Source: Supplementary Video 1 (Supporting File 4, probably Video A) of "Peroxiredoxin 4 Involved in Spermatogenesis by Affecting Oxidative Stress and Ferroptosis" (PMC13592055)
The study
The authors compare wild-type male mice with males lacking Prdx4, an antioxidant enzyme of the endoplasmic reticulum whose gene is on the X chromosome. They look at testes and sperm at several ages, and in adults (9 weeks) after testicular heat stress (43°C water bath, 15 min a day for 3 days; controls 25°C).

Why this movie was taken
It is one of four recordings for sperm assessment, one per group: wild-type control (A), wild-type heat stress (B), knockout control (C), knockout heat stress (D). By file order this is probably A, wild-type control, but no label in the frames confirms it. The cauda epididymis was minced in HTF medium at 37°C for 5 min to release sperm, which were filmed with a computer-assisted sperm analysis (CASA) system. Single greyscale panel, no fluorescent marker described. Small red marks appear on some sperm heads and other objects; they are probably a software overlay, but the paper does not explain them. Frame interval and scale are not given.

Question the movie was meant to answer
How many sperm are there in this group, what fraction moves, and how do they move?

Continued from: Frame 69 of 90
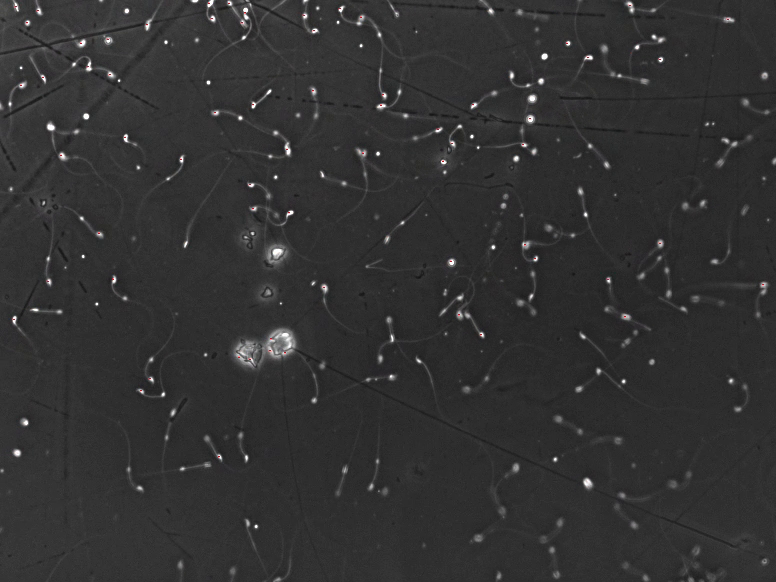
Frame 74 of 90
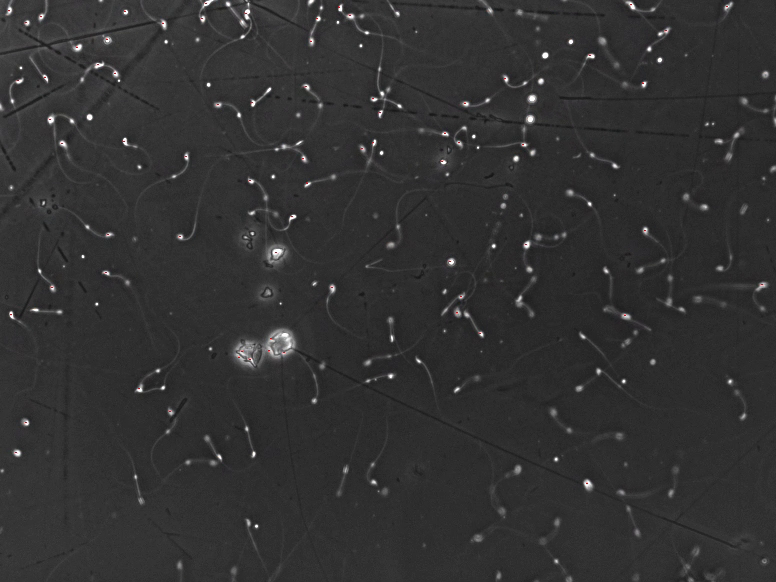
The motile sperm keep cycling between building and releasing bends, with no sign that dynein activity or its ATP supply is fading. Left of the granular cells, the upper member of the oppositely directed pair swings its midpiece across and back in about five frames, and its head and junction finish about a quarter of a midpiece ahead. Its partner has just straightened and is loading again: its midpiece curls into a hook while its head slips slightly back, probably the recoil before the next stroke. Farther left, a sperm holds its head for about three frames, then straightens and bends the other way as its head advances about a third of a midpiece.

One crossing sperm sweeps its junction out and back but gains almost nothing, so beating alone still does not measure progression.

Two midpieces still meet at the bright round body as it advances about a third of a midpiece, favouring attached heads over chance overlap. The straight sperm stays still.

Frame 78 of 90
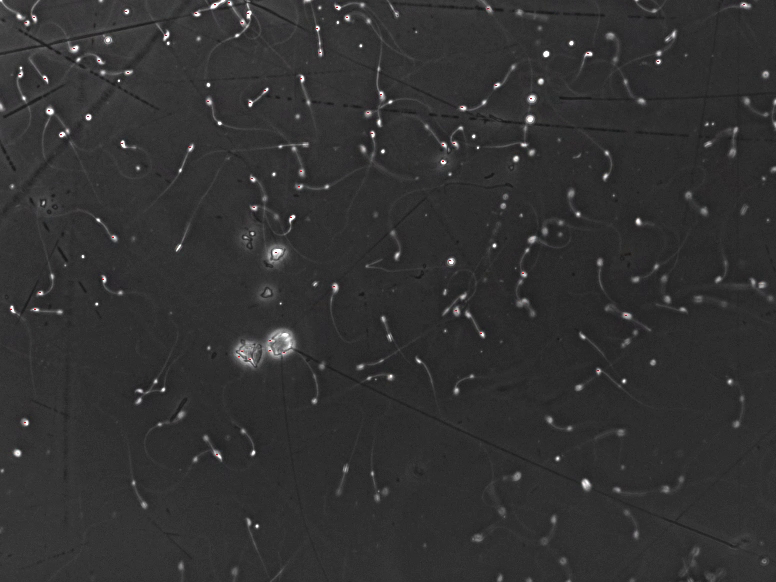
The motile sperm now discharge the bends they had loaded, and left of the granular cells this supports the load-and-release reading. The lower member of the oppositely directed pair was hooked as its head slipped back; it straightens within about two frames, and its head ends roughly two-fifths of a midpiece ahead. Its partner straightens too and gains about a third the other way.

Right of centre, one sperm reverses its midpiece curve while head and midpiece-tail junction both advance about half a midpiece, as expected if dynein activity switches sides. Beating without progress also recurs: higher up, one head swings aside and back in four frames for almost no gain, and a blurred sperm loops its tail around itself while its head barely shifts. That loop could reflect an asymmetric waveform, often calcium-driven in mouse sperm, or drag at the glass; neither is shown.

The hairpin sperm and the straight sperm at the left stay still.

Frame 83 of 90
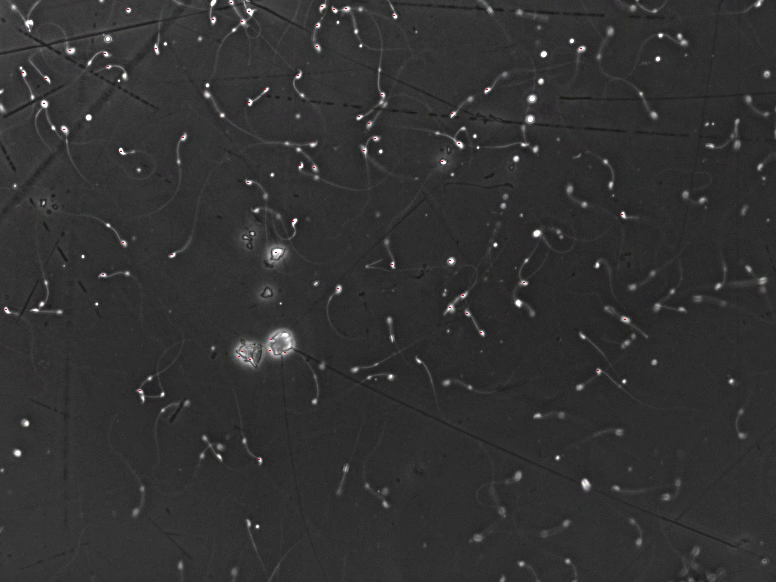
The motile sperm continue whole beat cycles with small net steps, so dynein activity and its ATP supply still show no sign of fading. Beside the hairpin sperm, one sperm's head swings aside for three frames and returns, ending about a third of a midpiece ahead. Farther right, another goes from curved to straight and back in five frames for a similar gain. Above them, a head stalls for about three frames with its midpiece bent, then surges as that bend opens, repeating the load-and-release pattern.

The sperm with the looped tail still goes nowhere: one end of its midpiece sweeps across while the other hardly moves, brightens and becomes round, probably through rolling or a change in depth. Attachment or an asymmetric beat could explain this. A single head can therefore look round, and the case for joined heads in the bright body at the left rests on its two flagella, which both still leave it as it moves on.

Left of the granular cells, the lower sperm is hooking again, and its partner has advanced. The hairpin sperm stays fixed.

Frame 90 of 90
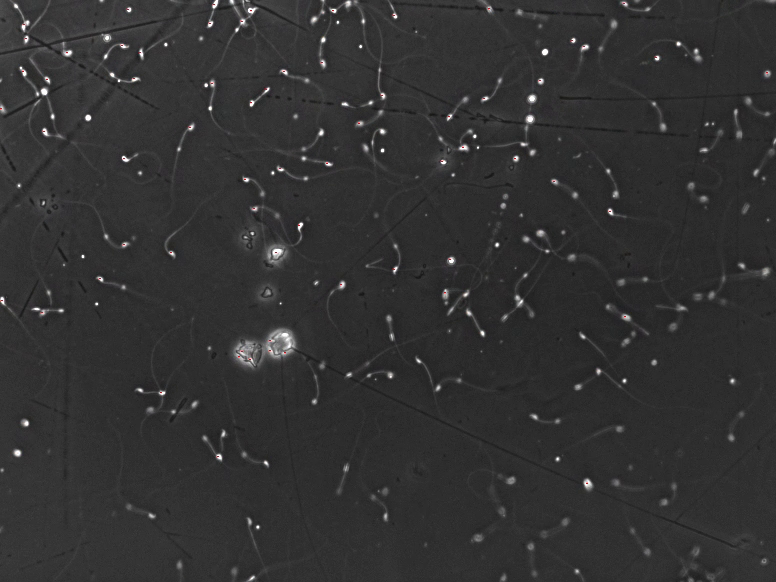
The motile sperm are still beating as the recording ends, so dynein and its ATP supply have lasted throughout. Left of the granular cells, the upper member of the oppositely directed pair slips back, surges as its midpiece straightens, slips back and surges again. The slips come about four to five frames apart, close to earlier cycles, and head and junction finish roughly two-fifths of a midpiece ahead. Its partner fully reverses its midpiece bend, yet its head retreats slightly and recovers for no gain. Nearer the left edge, a sperm folds into a hook and reopens with almost no progress, although it advanced in earlier cycles, so progress varies within one cell.

The bright round body advances about another half midpiece beside a stationary free body, bringing its net travel since the start to more than three midpieces. Its two flagella have stayed with it all the way, so chance overlap is ruled out and two sperm joined at their heads are most likely.

Altogether, this sample holds progressive, in-place and still sperm, broadly as expected of a normal cauda sample. By eye most cells move, but any effect of Prdx4 or heat requires the other groups.

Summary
Mature cauda sperm, probably activated by bicarbonate in HTF (bicarbonate raises cAMP and beat frequency, known from other work [PMC2991337]), beat as dynein on opposite sides of the axoneme alternates. From frame 1 the field holds many largely separate sperm, many with a probable cytoplasmic droplet. By frame 10 many were beating, with cycles of about five or six frames, and the rhythm persisted to frame 90. Progress came unevenly. Heads often paused while the midpiece bent, then surged as it straightened (frames 25–28, 65–69, 74–78), typically gaining a third to half a midpiece. Other sperm beat with little progress (frames 32–36, 78–83), and gains varied within single cells (frames 36–52). Still sperm shared the same medium, so damage or adhesion probably held them.

Drift is small: some free round bodies do not move and others creep by up to about half a midpiece over the whole recording, in different directions. Many sperm travel several midpieces in that time.

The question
The movie answers partly. Number: by eye, roughly 110–130 sperm share the field (frames 1 and 46). Crossing and defocused cells make this uncertain, and without scale or depth it is not a concentration. Motile fraction: about 30–40 sperm keep head and midpiece in place over frames 39–54, so roughly two thirds to three quarters move; this is a by-eye count. Manner: progressive swimming with wide head swings (frames 16, 25, 41–52), beating in place (frames 36, 78–83) and stillness coexist. Speeds need the missing frame interval. In the other three recordings fewer bright spots leave their place within ten frames: 22–32%, 22–25% and 12–14%, against 44–49% here, counting debris in all. That fits this movie being the unstressed wild type, but one field per group cannot establish a Prdx4 or heat effect.

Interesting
1. Left of the granular cells, one sperm keeps its head in place to within a fraction of a midpiece from frame 1 to 90 while its midpiece angle swings. Its bends recur about every eight or nine frames (frames 16–33), slower than the five or six of free swimmers. It is probably held by the glass, so its axoneme may be healthy although tracking would score it as slow; mouse sperm deliberately tethered by the head also keep beating [PMC8159377]. Moderate confidence; film on non-stick coating and add a viability dye.

2. A bright round body at the upper left carries two flagella, only one with a droplet, from the first frames to the last, and travels more than three midpieces while a nearby free body moves about half of one. Two sperm joined at their heads are the likeliest explanation, and head tracking would count them as one cell. Confident of the two flagella and the travel, less of the joining; higher magnification with a DNA dye would count the heads.

3. Some sperm move without a visible midpiece beat: near the granular cells a hooked one keeps its hook from frame 2 to 90 yet travels about two midpieces, more than free bodies drift. Faint distal tail bending may drive it. Many swimmers also carry droplets, so droplets do not abolish motility; in mice they are common on epididymal sperm, usually at this junction, and may help supply energy [PMC3796460]. Stain droplets and compare waveforms at higher resolution.

4. Pause-and-surge progress recurs, and one cell's gain differs between cycles. This may reflect waveform geometry or changing surface contact rather than ATP supply. Confident of the pattern, unsure of its cause; use high-speed three-dimensional flagellar tracking with the glass distance measured, and alter ATP or calcium supply.

